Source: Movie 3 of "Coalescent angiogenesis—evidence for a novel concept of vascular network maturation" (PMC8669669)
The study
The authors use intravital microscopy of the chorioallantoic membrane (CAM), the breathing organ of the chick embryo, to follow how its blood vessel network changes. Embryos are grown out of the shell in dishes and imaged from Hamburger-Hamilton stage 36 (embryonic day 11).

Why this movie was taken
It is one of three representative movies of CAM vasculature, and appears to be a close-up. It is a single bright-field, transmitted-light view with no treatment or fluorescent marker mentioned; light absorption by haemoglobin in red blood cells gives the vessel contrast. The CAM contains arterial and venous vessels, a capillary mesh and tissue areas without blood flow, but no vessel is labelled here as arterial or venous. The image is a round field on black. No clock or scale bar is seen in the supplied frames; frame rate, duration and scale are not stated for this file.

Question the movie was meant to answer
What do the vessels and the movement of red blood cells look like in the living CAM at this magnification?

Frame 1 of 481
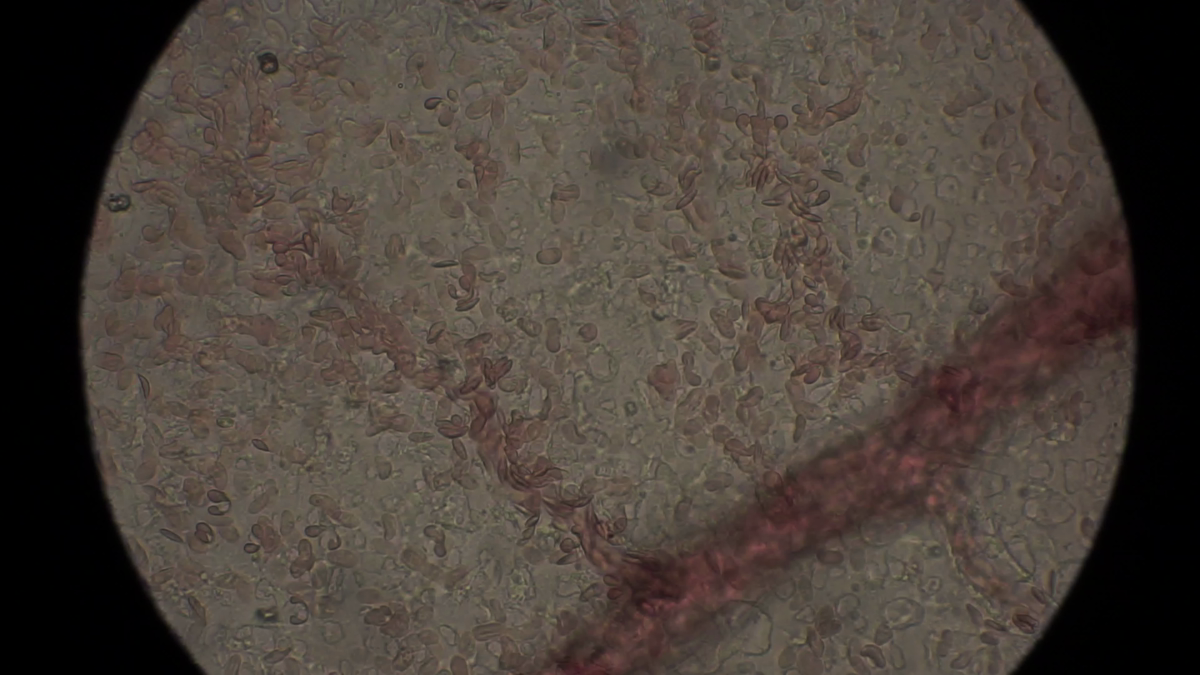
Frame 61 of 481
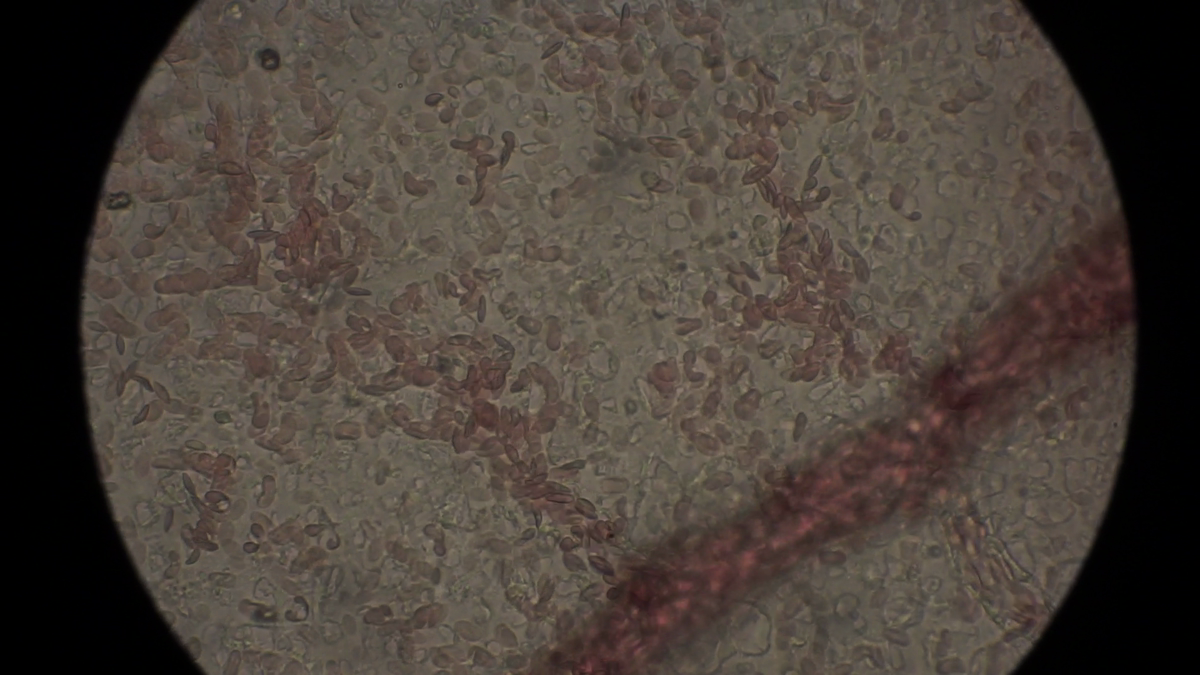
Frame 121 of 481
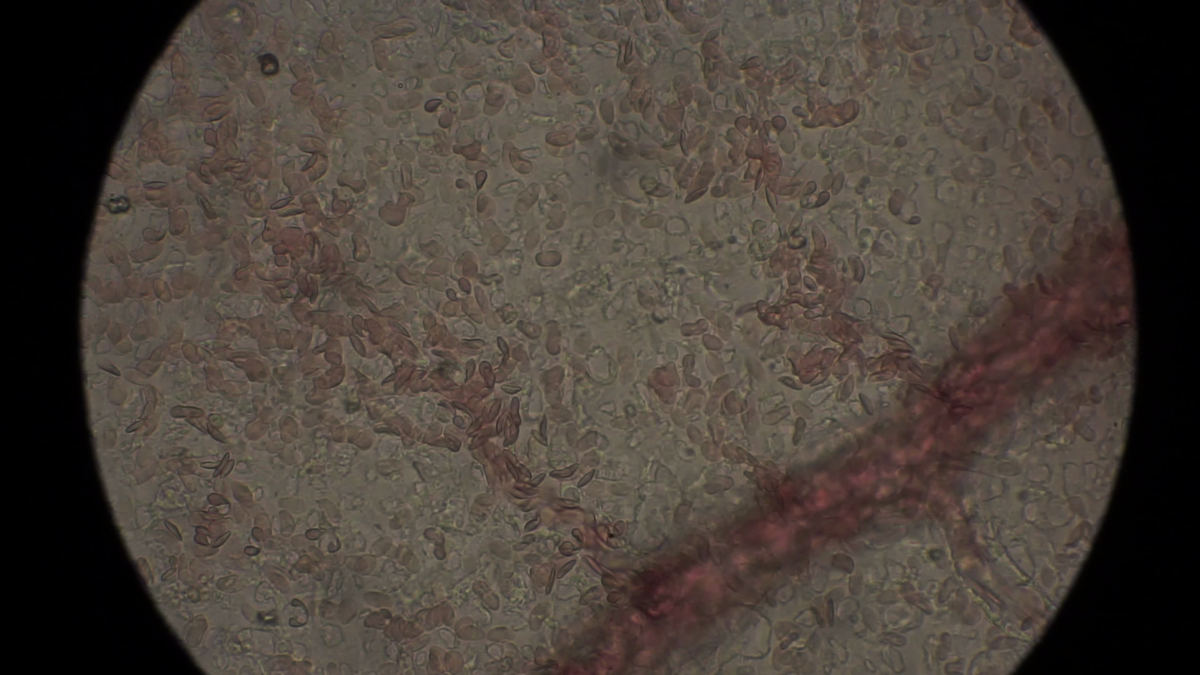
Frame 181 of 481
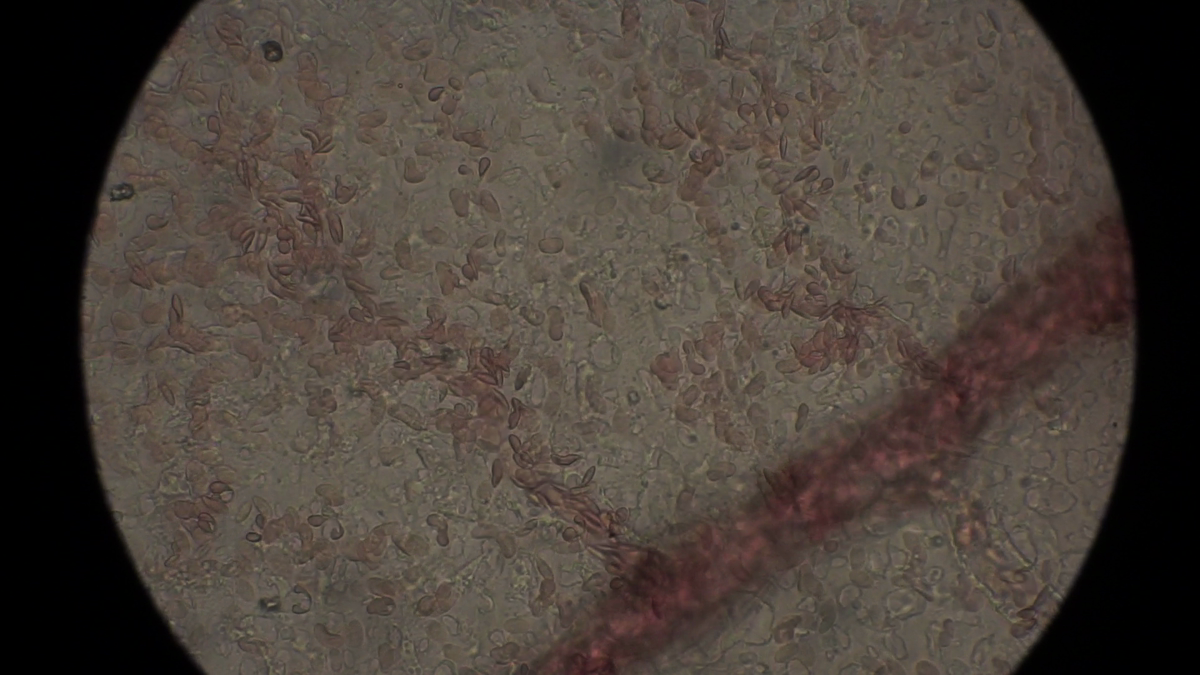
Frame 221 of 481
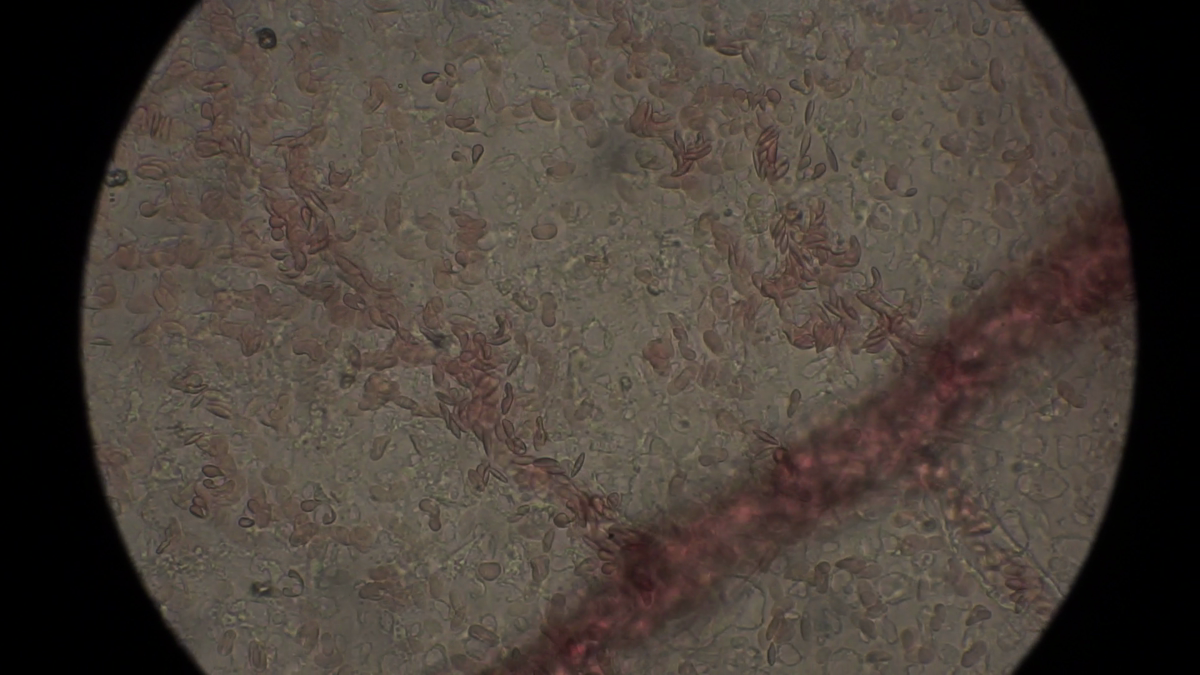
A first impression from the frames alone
Isolated, persistently dense red-cell cluster with no visible connection to the trunk. Frames: a compact group of overlapping, partly curved or ring-like cells recurs in the same tissue place (for example 1, 42, 97, 138, 275, 330, 412, 439), while the surrounding mesh is mostly single cells. The notes do not explain it. No draining venule was identified although all four visible branches bring blood in. Inference: it could be a vertical vessel seen end-on, possibly a drain for this bed or a separate inlet, a convergence node in the mesh, or a slow pocket.

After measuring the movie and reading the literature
Folded objects stay put in a capillary crossing
The "dense cluster" in the chick breathing-membrane capillaries is two folded red objects, probably red blood cells, that stay in place through the film at a wide, slow crossing while other cells stream past, with no sign that blood drains out of view there.

What could not be shown comes first. No tissue post is resolved, there is no depth stack, and my only test of cells draped over posts with their arms downstream gave no support: 2 of 22 sites agreed with the flow and 8 of 22 opposed it. That test failed to register the clearest object, so draping is untested rather than refuted.

The chick chorioallantoic capillary bed is a thin perfused sheet broken by tissue islands. Near the left edge of this movie the first reader saw a compact red-cell group that kept returning. It is real, seen at 12 of 12 sampled frames, and is two things superimposed.

The first is a fixed core of two folded red objects. Both are in place in the median of each third of the film; one of the two could be tracked independently to the end. Both are as red as passing cells, but a third neighbouring ring is not, and a persistence score did not separate them from static tissue. They are probably red cells. If the stated 50 frames per second applies, they stay for about 9.6 s.

The second is a changing group in transit. With the core masked, the spot is redder than 63 of 63 and 78 of 78 control windows on two grids. Consecutive frames show cells arriving and leaving, though I did not count them. Motion crosses from lower right to upper left, and net radial motion is +0.48 pixel per frame, inside the control range of -1.86 to +0.66. This speaks against a drain, the reader's first suggestion. It is slightly outward at all three lags, so a weak inlet from below remains possible.

The spot is nearly all lumen (0.945; control median 0.38) and rather slow (2.15 against 3.44 pixels per frame, 20th percentile). These leave it 1.45 residual SD high, but lumen was defined from redness variation, so the account is partly circular, and high standing redness is not fully explained. An ordinary wide confluence, one of the reader's own options, remains the best reading.

The source paper covers islands and preferred pathways; Figs 1-3 and the supplement text were read, Fig 4 and the embedded supplementary images were not. Fig 1C shows a dumbbell-shaped cell without comment. The nearest paper opened reports mammalian red cells lingering briefly at bifurcations. What is left as new is the persistence of two folded objects here, with one similar object seen by eye in Movie 2; their identity and what holds them need higher resolution and longer recording.

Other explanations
Vertical drain: about 5%. In 3 of 3 lags net radial motion is outward, not inward. For it: high standing redness. No blurred vessel was seen below by eye. PIV is biased low near fixed objects and is not weighted by cell number, so a small out-of-plane loss is not excluded.
Vertical inlet: about 12%. Net radial motion is outward in 3 of 3 lags and near the upper end of the controls, though inside the range. Only a depth stack can settle it.
Trapped pocket for the whole group: about 3%. Cells around the core change between consecutive frames (by eye, not counted).
Fixed objects are tissue (nuclei, pillar or debris), not red cells: about 25%. For: persistence like static tissue, 1 of 3 objects not red. Against: H1 and H2 are as red as passing cells and show similar outlines. The confluence reading survives this rival.
Red cells stuck by adhesion with no post: about 20%; not separable here.
Drift, focus or repeated frames: unlikely. No duplicate frames; residual registration SD 0.2-0.3 px.

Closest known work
Nearest opened: PMC13351919 (passages). Same: red cells slow and reside at a bifurcation apex, with wall contact. Different: transient residence of mammalian cells, against two folded objects, probably nucleated red cells, that do not leave in about 9.6 s. What is left as new is only that persistence and folded shape, in 2 objects here and 1 by eye in Movie 2.
PMC5054008 (opened at passages): red cells move and deform among pillars in the zebrafish caudal vein plexus; no holding was described in the passages read.
PMC2911408 (opened by keyword): flow-shaped pillars in the CAM; no match for trapped or red cells.
PMC8669669 (source, opened): islands and preferential pathways in this tissue.
Abstract only, not opened: PMC11480766 (lingering in a microfluidic bifurcation); PMC8303182 (shape change at obstacles).

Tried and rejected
Arm-versus-flow test: 2 of 22 sites within 60 degrees, 8 of 22 opposed, mean cosine -0.2; failed to register H1, so unreliable, but it gives no support. Patch correlation: no separation from static tissue. H1 tracking: lost after about frame 300. First PIV, 121-frame background: locked on static structure; repeated with a 13-frame high-pass, which caps speeds at 10 px/frame at lag 2. Redness spectrum: no cluster-specific rhythm; peaks overlap controls and stage drift. The 40 strongest persistent red spots were viewed but not scored, since vessel and tissue edges are among them. One planned registration failed on a software error and was rewritten. Not run, no calls left: counting individual crossing cells, manual scoring of arm direction, tracking the Movie 2 object.

